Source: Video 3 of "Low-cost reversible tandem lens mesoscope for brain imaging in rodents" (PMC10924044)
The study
The authors build a widefield fluorescence mesoscope from two camera lenses that can be swapped to give two fields of view, and test it on a resolution target, brain slices and living neonatal rats and mice.

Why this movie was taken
It is an in vivo test. If Video 3, it shows a mouse aged P8-10 (Shank3B line, genotype not stated) with the small-field configuration, 6.0 × 5.0 mm; Videos 1 and 2 use 12.6 × 10.5 mm. GCaMP7s (neuronal calcium sensor, synapsin promoter) was delivered by AAV9 at P1. The head-fixed animal is under isoflurane, with skin removed and the cortex imaged through the skull. Single panel: grey is the mean projection of the raw recording; colour overlay is fluorescence change (DF/F). Acquired at 10 Hz, 4 × 4 binning; 600 frames, 1 min. No clock, colour bar or scale bar is visible.

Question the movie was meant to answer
Can the mesoscope detect spontaneous calcium signals in vivo, and if so where and when do they appear?

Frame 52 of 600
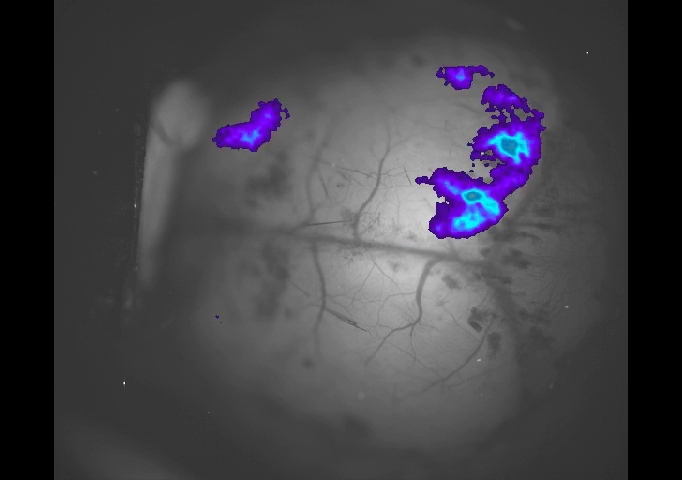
The neonatal cortex is building its circuits, and its neurons fire in spontaneous bursts before much sensory experience arrives. Action potentials open calcium channels, and calcium binding brightens GCaMP7s in these neurons, so DF/F reports the summed activity of local populations, not single cells, blurred further by the skull. The superior sagittal sinus separates the two hemispheres and seems to meet the transverse sinuses at one end, which I take as posterior; absorbing blood makes these vessels dark. Other work finds that light isoflurane makes such events rarer without changing their basic properties [PMC6775252].

After more than a second of silence, small patches flicker on both sides of the sinus at about 2 s, so both hemispheres carry working sensor. At about 3.2 s a small posterior group in one hemisphere ignites and within 0.6 s recruits a strip towards the midline; a separate posterolateral focus joins it. The curved band then holds and intensifies in place for over a second, and its lateral end reaches far-lateral cortex only near 5 s. Rapid recruitment followed by sustained local firing fits recurrent excitation. The band probably includes visual cortex, where other work separates retina-driven events from stronger, cortically generated ones [PMC6775252]; these frames cannot tell them apart. An anterolateral patch appears about 1.8 s after band onset, so a direct link is doubtful. The opposite hemisphere stays almost silent during the band.

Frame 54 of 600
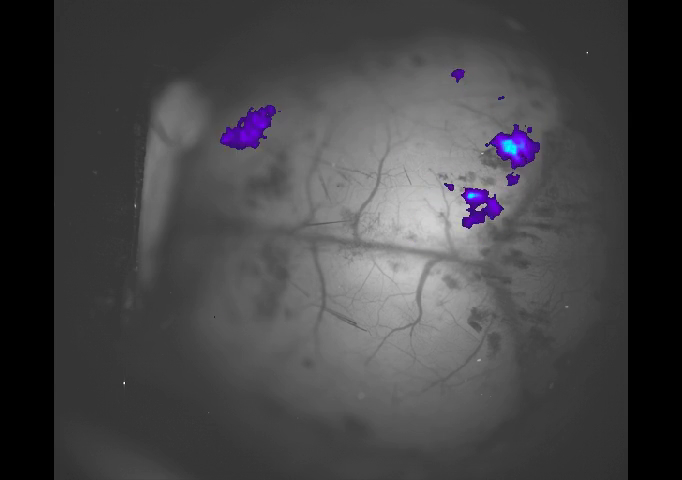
The burst is ending: neurons across the posterior band seem to have largely stopped firing together, and their calcium is being pumped back out of the cytosol or into stores. Within about 0.2 s the weakly active bridges drop out and the band breaks into two main islands around its former strongest cores, while the core nearest the midline fades sooner. The islands dim in place and no new cortex is recruited ahead of them, so this looks like near-synchronous termination rather than a fast travelling front; slow, retinal-wave-like drift would not show in so short a time.

GCaMP7s releases calcium slowly, so firing probably fell before the signal did. The overlay appears to be thresholded, so its area can collapse faster than the calcium itself declines.

The anterolateral patch also weakens but loses less area, so its neurons share the decline, which hints at common timing without proving a shared drive. The opposite hemisphere stays essentially silent.

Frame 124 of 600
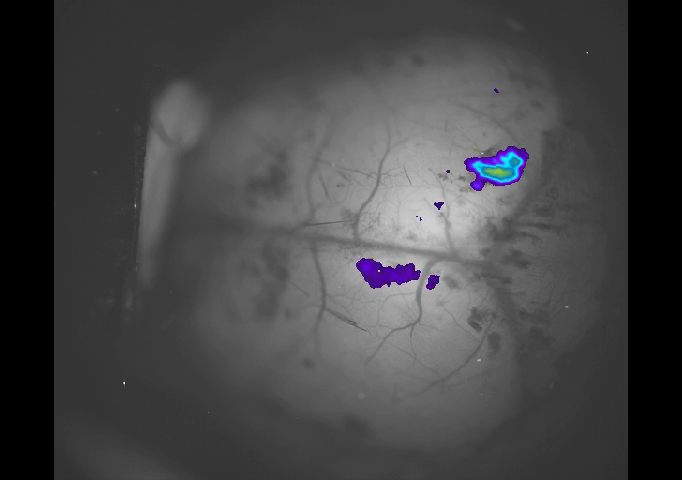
The cortex is producing separate, short local bursts in both hemispheres rather than one repeating global event. Far-lateral neurons of the first hemisphere ignite while the last posterolateral island of the band is still fading, so one population overlaps the next. About 1.5 s later a medial patch and then a second, more lateral patch become active across the midline. Both drift posteriorly as continuous patches: the medial one by almost 2 mm in 2 s and the lateral one by about 1.4 mm in little over 1 s. This is a paired travelling wave of roughly 1 mm per second, probably crossing two linked maps driven by one moving input, such as a retinal wave. A small spot answers it just across the sinus, the mirror position of its medial part.

After near-silence, the anterolateral patch fires again without the posterior band, weakening my hint of common timing; a faint frontal spot at the mirror position may be its callosal partner. Now posterior cortex bursts strongly between its former cores, while a weaker strip runs beside the midline opposite, probably retrosplenial or medial parietal. Their positions do not mirror each other, so shared timing need not mean callosal coupling.

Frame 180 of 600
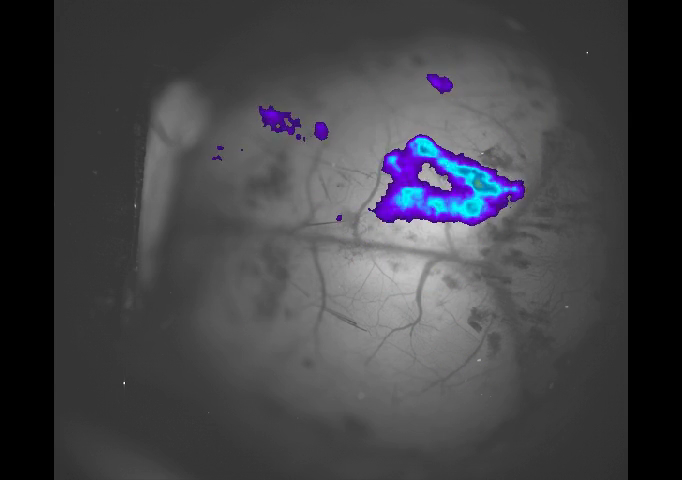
The cortex goes from compact local bursts to its broadest recruitment since the posterior band. The midline strip opposite falls quiet, but posterior neurons only dip and then rekindle about a second after their first burst. As they weaken again, a neighbouring posterolateral population about 1 mm farther lateral ignites and builds within 0.6 s to the strongest peak yet, then fades almost in place over more than a second. This suggests local recurrent firing passed between adjacent groups rather than a long-range wave. A small opposite patch, mirroring the posterior group rather than the stronger burst, appears as that group fades and lasts about a second, so weak callosal recruitment or shared input is possible.

As the burst fades, a small group beside the sinus becomes active, enlarges laterally and is answered by a weak spot across the sinus. A weaker, more lateral focus follows. Within the next second activity links these two sites and extends posteriorly, enclosing a silent core. Because both foci lie at its anterior corners, the ring probably grew by recruitment around that core. No burst occurred in the core since the opening band about 13 s earlier, so a separate area or local inhibition fits better than refractoriness.

The ring reaches the medial edge of the earlier posterolateral burst, where an area border or lingering refractoriness may limit it. The opposite hemisphere is silent at the ring's peak, arguing against strong callosal drive there, while faint anterolateral patches could be coupled or coincidental.

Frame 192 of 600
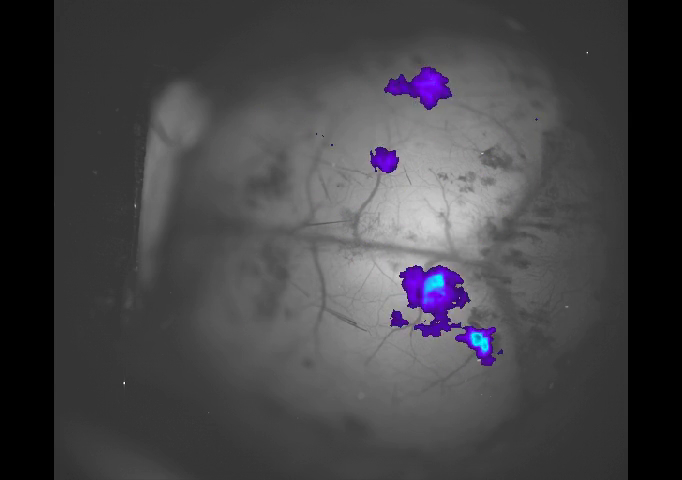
The broad one-sided event ends as an ordered shutdown, and within about a second neurons across the midline take over. The ring stops firing from its anterior side, with its medial and lateral limbs shortening toward a posterior remnant that dims and almost vanishes. Since the anterior corners were also recruited first, this probably is a burst sweeping posteriorly, each site tiring in turn through synaptic depression or potassium currents, although thresholding exaggerates the retreat. The core stays silent throughout, yet it fired with the opening band 13 s before, so a separate area or local inhibition fits better than lasting refractoriness or missing sensor.

A small group at the former anterolateral corner nearly falls silent, then reactivates, as does a lateral patch that gains an anterior neighbour and merges with it, so local networks can restart quickly.

In the opposite hemisphere, faint specks become two strong bursts within 0.2 s, medial and posterolateral. They lie roughly opposite parts of the ring, but lag its peak by about a second, far longer than direct callosal conduction. Slow recruitment, separate drive or coincidence remain possible.

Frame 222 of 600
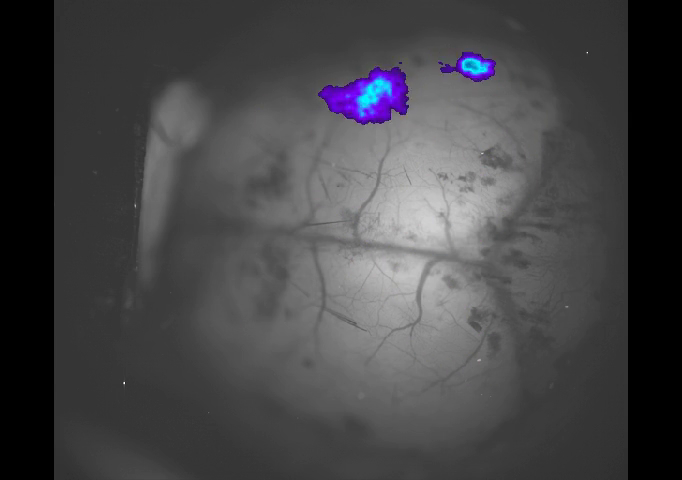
The cortex hands activity back across the midline, and one lateral population then bursts twice in about 2 s. First the two opposite-hemisphere bursts grow and fuse within 0.5 s, suggesting recruitment through short-range connections, and only specks remain 0.5 s later. GCaMP7s usually releases calcium more slowly than that, so thresholding or DF/F processing probably sharpens the apparent shutdown.

In the first hemisphere, the lateral patch goes quiet posteriorly but survives in its anterior part. There neurons rebuild to a strong peak extending anteromedially, weaken, then fire again with a more anterior extension. Surviving activity probably reseeds the local network, although renewed thalamic input could do the same. The site may be somatosensory cortex, where early bursts are known from other work.

A separate posterolateral group strengthens with the second burst, hinting at shared drive. Small medial patches flicker in each hemisphere at different times. Neither strong lateral burst has a visible mirror partner, further weakening obligatory callosal coupling.

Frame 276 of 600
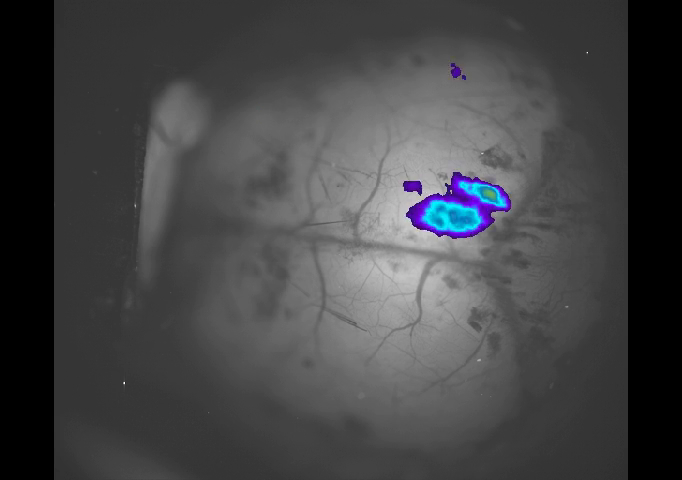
The cortex moves through one hemisphere in separate steps, passes through a near-silent moment, then ignites a strong posterior burst. As the lateral population fades over about a second, the anterolateral one strengthens and peaks after it. The cortex between them shows no activity, so a long-range projection, perhaps somatosensory to frontal-motor, is possible, as is coincidence. A speck at roughly the mirror frontal site could be weak callosal recruitment, but is small enough to be noise.

After both fall silent, a small group near the sinus starts firing and within about 0.9 s becomes a large medial burst. It spreads mostly laterally and along the anterior-posterior axis, with little advance toward the midline, which suggests local excitatory recruitment bounded medially. A narrower, stronger posterolateral strip adjoins it across a weaker seam, perhaps an area border between retrosplenial or medial visual cortex and primary visual cortex. Shared thalamic or retinal drive could ignite both. The opposite hemisphere stays silent even this close to the midline.

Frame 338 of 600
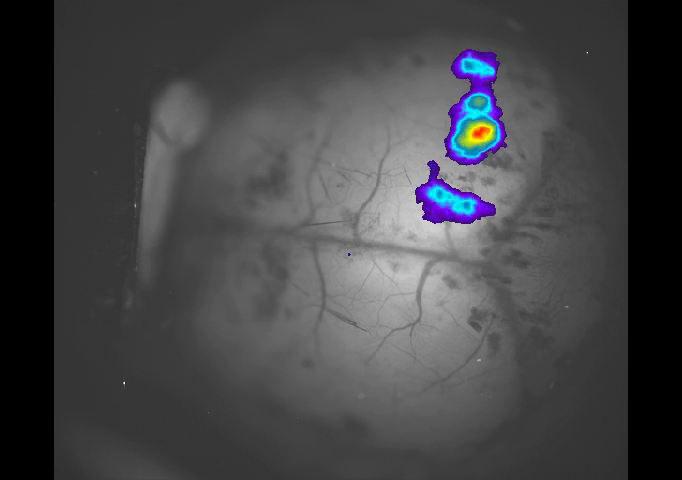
The cortex falls silent, then activity passes from the hemisphere that had stayed quiet to its midline partner and on to posterior cortex. The medial and posterolateral populations dim, rekindle once and fade within about 1.2 s, leaving most of a second with no site detectably active. A far-lateral spot flickers first; then a small posterior group across the midline fires and its activity advances anteriorly and toward the sinus, covering about 2 mm in 2 s. Because the active site moves continuously, this is probably a travelling wave, the reverse of the ring's sweep.

As the wave arrives beside the sinus, the strip directly opposite ignites, becomes equally strong within 0.5 s, and both strips burst side by side before fading together. This is the clearest mirrored pair so far, so callosal coupling may work locally between medial areas, although shared drive would look similar. A strong far-lateral burst runs through the same period, and the frontal patch flares afterwards without a partner.

The first hemisphere then reignites within a second. A strong posterolateral burst joins the revived far-lateral patch, while a separate medial band fires largely where the last medial burst was, so that tissue recovered within about 6 s. The arrangement recalls the opening posterior band, suggesting recurrent visual-area drive.

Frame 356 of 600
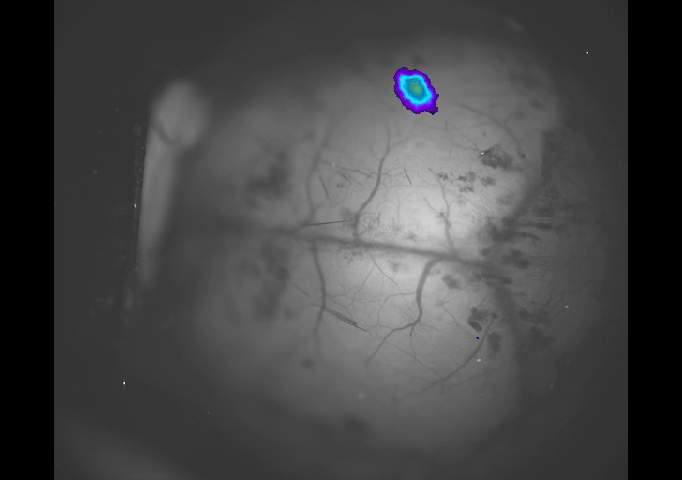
The posterior burst shuts down site by site, and a separate lateral population takes over in the same hemisphere. Medial neurons fall below detection within about 0.6 s, while the posterolateral core holds near its peak for the first 0.3 s. The far-lateral patch, about as bright as the medial band at the start, lasts slightly longer. Thresholding alone therefore cannot explain the order; these populations probably stop firing at different times, even if one retinal or thalamic drive engaged them. The posterolateral burst then splits and shrinks in place onto its strongest core, again more like local exhaustion than a travelling wave.

Before that core is gone, lateral neurons farther anterior begin firing and strengthen over about 0.6 s, with only a slight anterolateral shift. The cortex between stays undetectable, so this is probably a new local burst, perhaps somatosensory, although a long-range projection could have triggered it. Its mirror site stays silent, so strong callosal recruitment is again not evident.

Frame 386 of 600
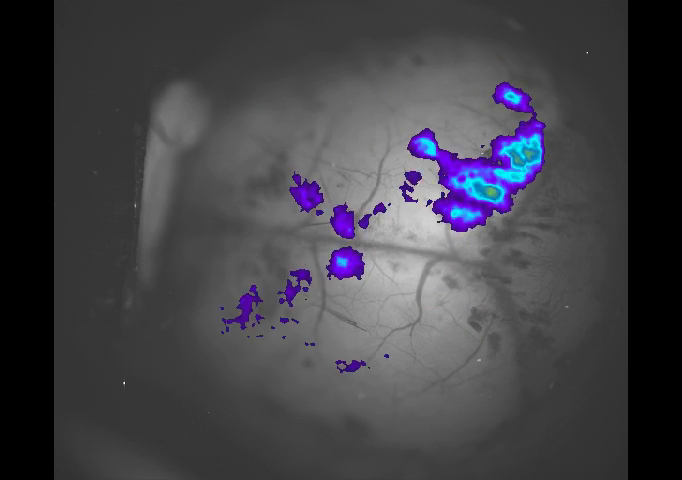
The cortex passes activity across the midline, then recruits its widest set of areas so far, in both hemispheres. As the lateral population weakens, briefly rebounds and goes quiet, medial and posterolateral neurons fire opposite. About 0.5 s after that medial burst appears, a strip just across the sinus becomes active and strengthens as its partner shrinks, extending the case for local medial callosal coupling; the lag suggests slow recruitment, and shared drive remains possible.

A weak group at the posterolateral margin persists for about 0.5 s, then ignites strongly. Within another 0.5 s neurons farther medially join in several cores, remaking the opening band. This looks faster than retinal-wave drift known from other work, so cortical amplification or broad thalamic input is likelier. The fading midline strip overlaps the band's medial end and may have helped seed it.

Meanwhile frontal and parasagittal groups on both sides become active together, the most symmetrical pattern yet. Callosal exchange or a shared subcortical or arousal-related input could synchronise them, perhaps as anaesthesia lightens, though hemodynamics or slight movement could contribute to the weak, speckled frontal signal.

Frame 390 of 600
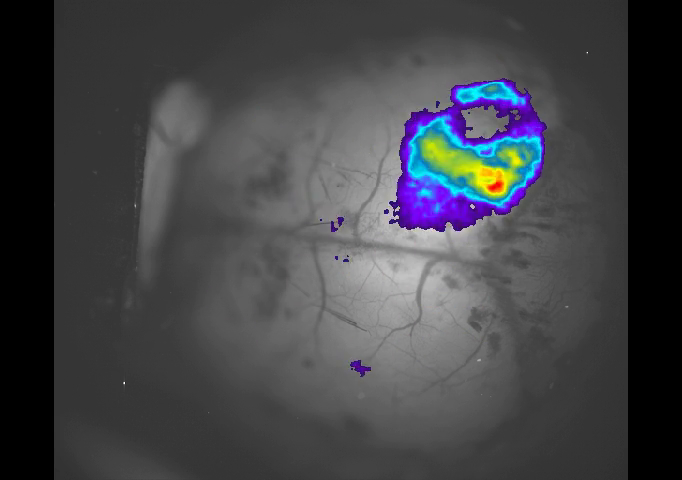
Posterior cortex in one hemisphere now amplifies its burst into one of the strongest responses so far, while the bilateral frontal and parasagittal activity drops to specks. Within 0.4 s the separate cores fuse into a continuous ridge and intensify in place. Its posterior margin hardly moves, so recurrent excitation on top of a shared thalamic or retinal drive fits better than a slow travelling wave. The medial core instead weakens as the ridge builds, then a weaker field around it partly recovers, so its neurons probably belong to a different area.

The far-lateral group extends anteromedially, and weak activity now joins it to the ridge around a silent core. This is not the earlier ring's core, which lies about 1.6 mm away and is now fully active. It is instead the site that produced the intense posterolateral bursts near 15 and 34 s. Both cores can therefore fire and be seen; each is left out of particular events, perhaps by surround inhibition, separate input or, here, refractoriness after its own burst about 4 s before.

The parasagittal pair fades almost together, supporting callosal or common input; such brevity argues against sustained lightening of anaesthesia. Posterior cortex opposite stays silent, so even this strong burst does not visibly recruit its mirror partner.

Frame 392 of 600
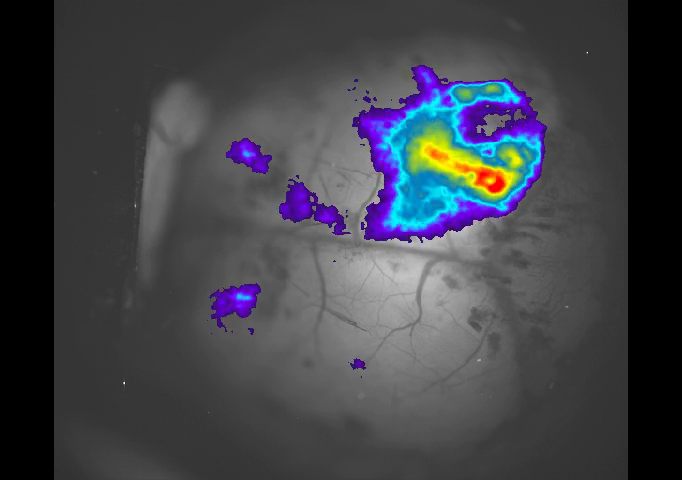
Posterior cortex is now recruiting its neighbours, not only intensifying in place. Over 0.2 s the ridge strengthens along its length, and the active territory extends anteriorly and toward the sinus while its posterior margin stays put. The anterior edge gains roughly 0.4-1.1 mm, taking the wide 12.6 mm field that the whole visible cortex implies; that is several millimetres per second, far faster than the roughly 1 mm per second drift seen earlier here. Excitation through horizontal connections, or broad thalamic input, fits better, although a shared rise crossing the display threshold can mimic a moving front. The medial field now brightens with the ridge, so if it is a separate area, the two are coupled. The silent core shrinks only from its rim, where scattered light could contribute.

Bilateral frontal activity, reduced to specks moments ago, resumes. Both frontal groups return together, the opposite one initially larger, which favours shared input over simple relay from the bursting hemisphere, though movement or hemodynamics could contribute. The parasagittal group returns on one side only, and posterior cortex opposite remains silent, so coupling across the midline looks area-specific.

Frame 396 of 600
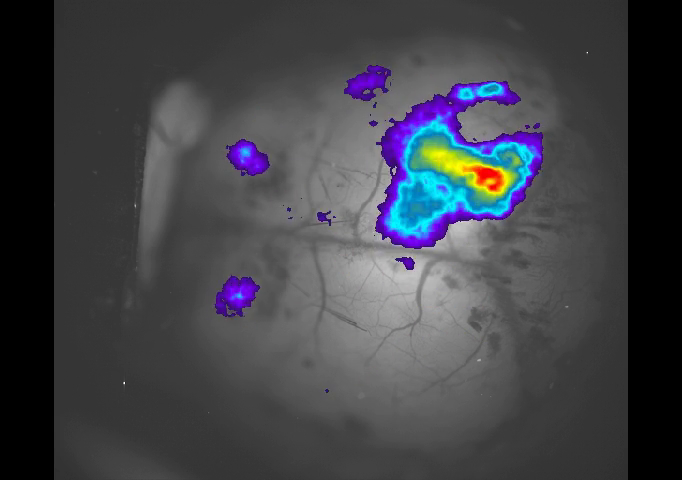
The posterior burst passes its peak and comes apart into its component populations. Neurons in the ridge's anterior limb weaken first, while its strongest posterior core grows for about 0.2 s before starting to shrink. The medial field also brightens for 0.2-0.3 s as that limb fades, then separates from the ridge along a weaker seam. This lag supports two coupled but distinct areas. Most of the anterior margin retreats in the last 0.1 s, partly a threshold effect. The silent core widens again as its rim fades, so the earlier filling was probably spillover or scattered light rather than recruitment there.

As the burst wanes, a weak group ignites anterolaterally, joins the territory briefly, then stands alone; it may be somatosensory cortex with its own network. A small spot appears across the sinus opposite the medial field, suggesting weak callosal recruitment, though scattered light is possible.

Both frontal groups persist while the parasagittal one nearly vanishes, so they are not simply driven together.

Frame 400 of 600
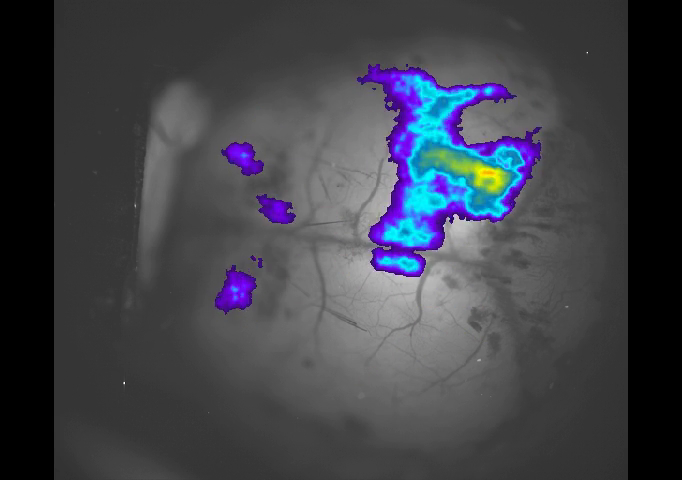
The posterior burst is handing its activity to neighbouring cortex rather than simply breaking up, as my last note implied. While the ridge's strongest core weakens in place, neurons lateral to its anterior limb, in front of the silent core, fire increasingly over about 0.3 s. They bridge the ridge to the far-lateral group and then reach the anterolateral patch, which had been fading. The patch therefore probably did not seed this spread; recruitment through horizontal connections, perhaps into somatosensory cortex, fits better, though separate thalamic input is possible. The core stays silent despite activity around much of it, although the same tissue burst intensely twice before; inhibition, separate input or incomplete recovery could keep it out of this event.

The medial field weakens on its ridge side but holds beside the sinus, so its active centre moves toward the midline. The spot opposite grows into a strip with its own peaks as the main burst fades, which makes scattered light less likely and local callosal coupling or shared drive likelier. A parasagittal group also returns on one side, while both frontal groups persist.

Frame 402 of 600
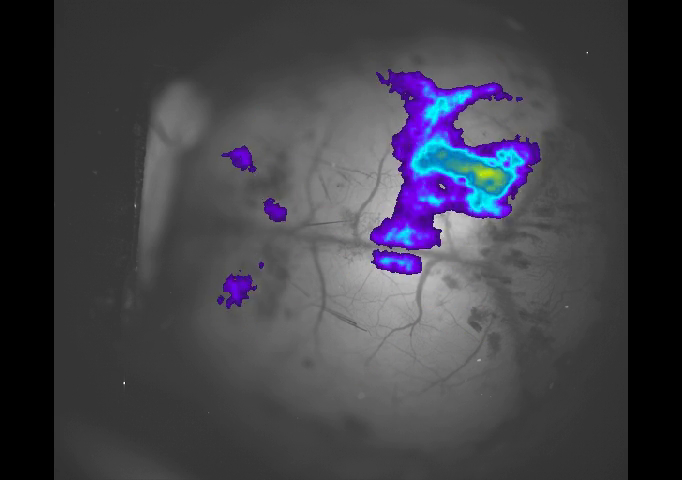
The cortex has stopped recruiting new territory, and populations on both sides of the midline now decline within the same 0.2 s. The lateral bridge in front of the silent core weakens and its anterolateral tip retracts, so the handover I described was brief and did not become an independent burst. The ridge dims in place and stays strongest posteriorly, consistent with firing falling while calcium is cleared.

The medial field fades first on its ridge side, where a small gap opens near the earlier seam, again suggesting two populations. Its sinus-side part and the strip opposite hold for about 0.1 s, then weaken together. That shared timing supports callosal coupling or common input, but cannot separate them.

The frontal and parasagittal groups shrink too. Withdrawal of a common subcortical drive could explain so wide a decline, as could simultaneous local exhaustion; a shared hemodynamic or movement component remains possible, since the averaged background would not reveal it.

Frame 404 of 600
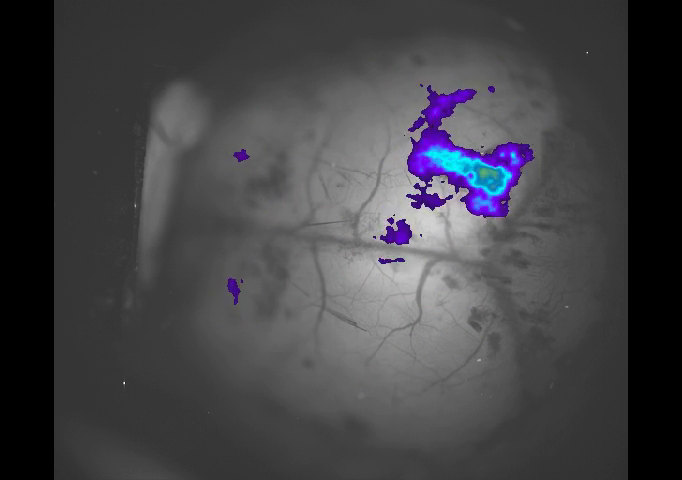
The cortex keeps shutting down across both hemispheres, but its populations do not all decay at the same rate. The posterior lobe beside the ridge's core, the lateral bridge and the sinus-side medial group began at similar intensity. After 0.2 s the posterior lobe still has a bright centre, the bridge is weak and nearly cut off from the ridge, and the medial group is a small remnant. Thresholding alone therefore cannot explain the order: posterior neurons probably keep firing longer, through stronger recurrent excitation or lingering retinal or thalamic drive.

Weak medial activity first thins to a narrow link, then leaves an island between ridge and sinus. The two-population reading may be too simple, although uneven decay within one area could also fragment it.

The strip across the sinus shrinks to a sliver, faster than its partner, as expected if it were the weaker follower. Both frontal groups dwindle in parallel and the parasagittal one disappears, still consistent with loss of a shared input.

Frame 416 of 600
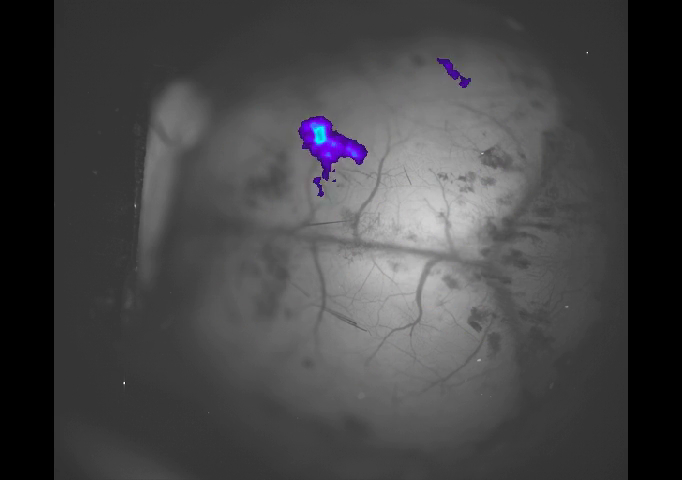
The cortex finishes its posterior burst over about a second while an anterolateral population fires twice. The ridge loses its anterior limb first and contracts onto its posterior core, whose last remnant disappears by the end; this supports longer-lasting posterior drive or stronger recurrence there.

The frontal groups on both sides and the sinus-side medial group first rebound together for about 0.2 s while the ridge weakens, so the shared input I thought was lost probably fluctuated instead. The opposite frontal group then fades sooner.

An anterolateral group, behind the frontal one, ignites within 0.2 s, peaks, nearly falls silent, then refires about 0.6 s later over a larger, posteromedially extended territory. Quiet cortex separates it from the ridge, so renewed thalamic input or local rekindling, as in the earlier double lateral burst, fits better than contiguous spread. Its mirror site stays silent, again arguing against obligatory callosal recruitment. A weak far-lateral strip appears with the second burst, perhaps coincidentally.

